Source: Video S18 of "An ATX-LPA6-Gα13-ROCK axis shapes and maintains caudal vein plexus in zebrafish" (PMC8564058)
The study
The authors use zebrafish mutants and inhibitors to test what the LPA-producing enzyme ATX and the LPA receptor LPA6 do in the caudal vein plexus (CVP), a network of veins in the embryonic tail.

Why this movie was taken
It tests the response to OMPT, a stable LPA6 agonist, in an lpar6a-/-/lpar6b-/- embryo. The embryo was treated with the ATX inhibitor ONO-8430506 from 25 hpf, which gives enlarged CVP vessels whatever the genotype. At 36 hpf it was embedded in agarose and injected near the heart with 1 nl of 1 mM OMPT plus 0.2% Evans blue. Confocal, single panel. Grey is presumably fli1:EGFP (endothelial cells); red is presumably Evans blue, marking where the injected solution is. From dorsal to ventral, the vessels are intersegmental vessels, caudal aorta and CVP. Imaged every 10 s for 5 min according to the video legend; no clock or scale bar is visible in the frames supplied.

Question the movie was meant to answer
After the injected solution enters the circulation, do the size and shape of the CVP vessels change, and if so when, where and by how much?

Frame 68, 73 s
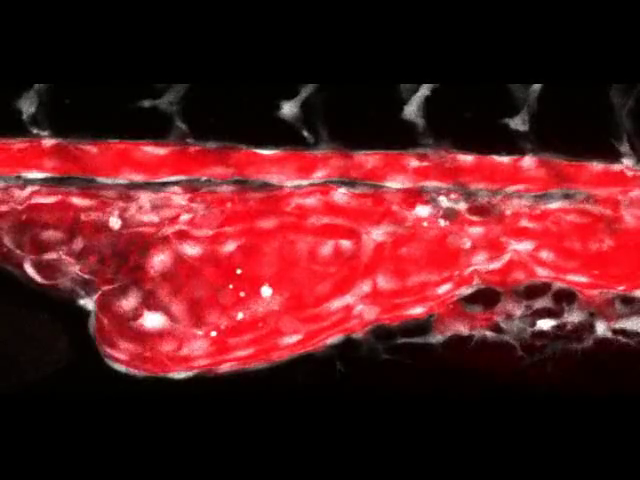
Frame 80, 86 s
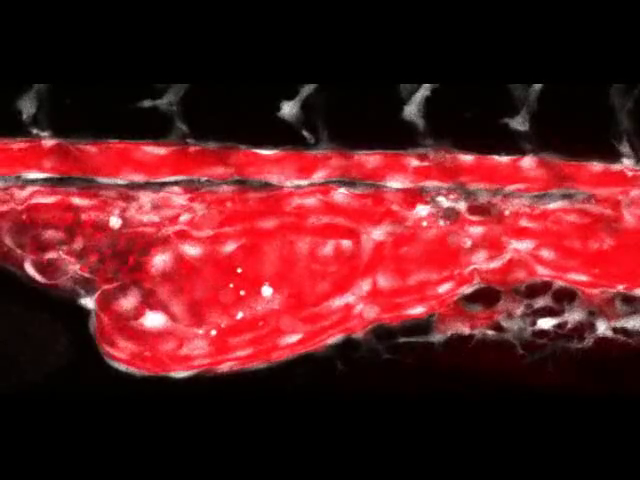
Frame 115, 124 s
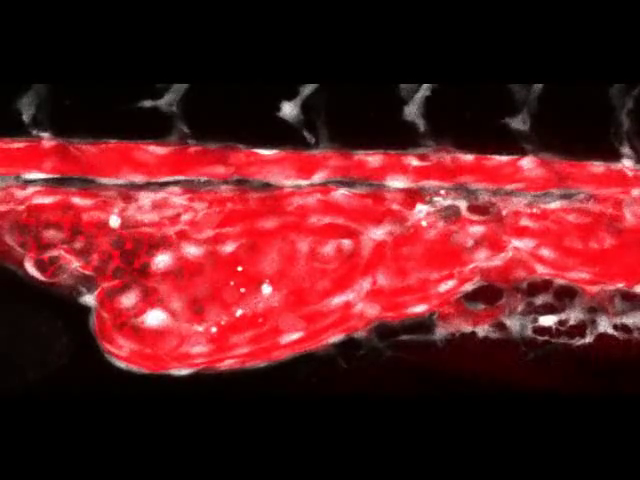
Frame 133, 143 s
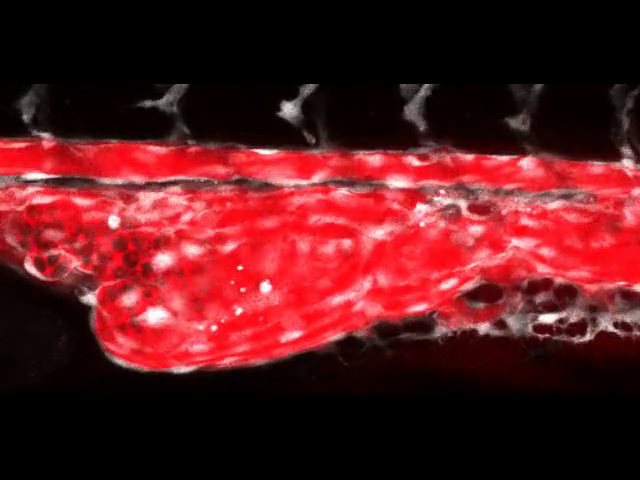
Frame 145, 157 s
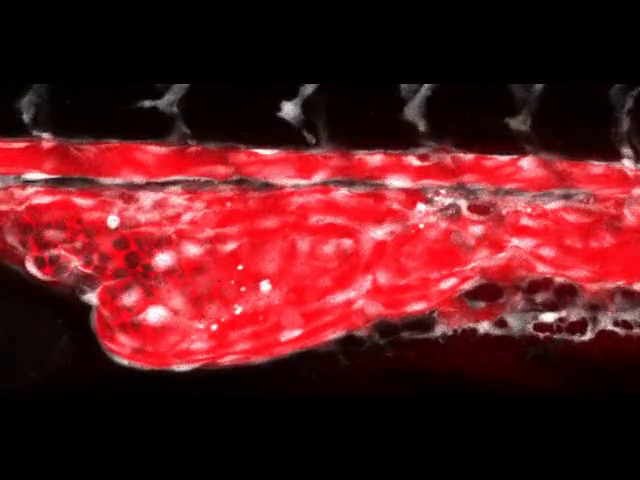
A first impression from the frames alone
The sac may also gather along the body axis, not only lose height. Seen: the large bright body and the small one just headward of it approach each other along the body axis as well as dorsoventrally. By eye their separation falls by about a quarter to a third between 73 s and 300 s, more than the 15% loss of sac depth, while the aorta stays still. Inference: the wall may be shrinking locally in area, so depth alone would understate the response. Uneven shortening could come from active contraction or from recoil of an unevenly stiff wall. The bodies may sit on different walls at different depths, so their convergence may not equal wall strain.

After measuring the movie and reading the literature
Shrinking tail vein mostly flattens, barely shortens
In one fish embryo lacking both LPA6 receptors, the wall of the swollen tail vein lost about a fifth of its height but only about 3% of its length after the drug arrived, so the striking approach of two bright bodies is a local exception, not the typical behaviour of the wall.

Two things could not be tested: true wall strain, which needs the z-stacks, and cause. What follows is projected motion in one embryo of this genotype.

The embryo lacks LPA6a and LPA6b and has a swollen caudal vein because ATX was inhibited. The first reader noticed that two bright bodies on the sac approach each other along the body axis more than the sac loses depth, and suggested that the wall gathers in length as well as height.

The pair does converge. Their separation falls from 33.7 to 22.8 px, mostly axially (27.4 to 15.2 px), while the dorsal vessels stay still. The reader's estimate is right, but the pair is not representative: only 2 of 161 similarly spaced pairs converge this strongly along the axis, and 27 move apart. Across 88 tracked points the sac shortens 3.3% axially and 20.6% dorsoventrally; dorsal vessels shorten 0.0% axially. A second method gives 3.1 and 21.0%, and imposed deformations were recovered. Even this small shortening is patchy. Only 1 of 5 strips, the middle one at 7.2%, differs from zero by itself, and the whole plexus in view shortens 1.0%. Depth loss is about 19%, not 15%, and depth understates projected area loss only slightly, 20.6 against 23.1%.

Fig 6D shows this embryo in cross-section beside the small body, with only one lateral wall labelled. That argues against opposite walls for most tracks. The large body may still be loosely attached or migrating, since it reverses direction midway, and foreshortening of a curved wall remains possible.

In other movies, vein axial strain exceeds dorsal strain in 3 of 3 OMPT embryos without ROCK inhibitor, but only S19 is clean; in S16 and S17 the dorsal tissue also deforms, which counts against using them. Vehicle and Rockout embryos, one each, show no shortening. From its peak swelling the Rockout sac loses 22% of its height and 0.3% of its length, against 21% and 3.4% here. With one Rockout embryo and sacs of different shape this is a lead, not evidence that the axial part needs ROCK.

The paper (PMC8564058) measures only the cross-section's long axis. This embryo's ratio, about 0.80, is at the strong end of its DKO group, fitting the legend's 'weakened' better than the text's 'not observed'. What is left as new is the axial and area numbers. Five searches found no such measurement for this vein. The finding is mostly ordinary: constriction dominated by loss of height, seen through an unrepresentative pair of landmarks.

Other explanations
1. Opposite walls sliding past each other (the reader's refuter). Against: Fig 6D cross-sections show GFP on one side only, the stack being cut off on the other. For: 3 of 26 close track pairs differ by 5-7 px. About 10% for the wall-wide signal; about 30% that the large body is at another depth or loosely attached.
2. Projection of a curving, flattening near wall (foreshortening). For: front and floor, where the surface curves most, move most. Against: the central strip has the largest axial strain. About 25-30%; not testable without z-stacks.
3. Drift, tail bending or tracker bias. Against: dorsal axial strain 0.0% and synthetic test. Under 3% in the main movie, but a serious confound in S16 and S17.
4. Passive emptying or recoil against active contraction. Rockout S20, from peak swelling, changed DV -21.8% and axial -0.3%; the main movie changed -20.7% and -3.4%; S19 -22.2% and -5.2%. One embryo each, no CI on the peak-to-end values. Undecided.
5. The large body migrating as a cell. It reverses direction near frame 100. About 20%.

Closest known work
PMC8564058 (opened) is nearest: same embryo and response; it reports cross-section shrinkage and its LPA6 and ROCK dependence. Left as new: only the axial and area strain numbers. PMC6105311 (opened, passages): antero-posterior anisotropic contraction of single aortic cells during blood stem cell emergence, at 48 hpf, not a whole vein responding in minutes. PMC8085226 (opened, passages): embryonic aorta modelled as a tube under pressure and axial stress. PMC12176649 and PMC7125298 (abstracts in search only, not opened): anisotropic endothelial tube mechanics and axial stretch in lymphatics. Five searches showed no axial strain measurement for the caudal vein.

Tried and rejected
Dense TV-L1 optical flow returned no output; replaced by incremental affine tracking. Long tracks failed in the S16 vein (6 points) and were sparse in S17 (14 points in x 80-360 range, residual 4.5-8 px), so those rest on the incremental method. S19 long tracks are few (24). Intersegmental-vessel peak spacing was too ambiguous in S16 and S17. Tracking of two small spots jumped to other objects late (S3, S4); not used. 'ROCK-dependent axial shortening' was rejected as a main claim because only one Rockout embryo exists and the sacs differ in shape.

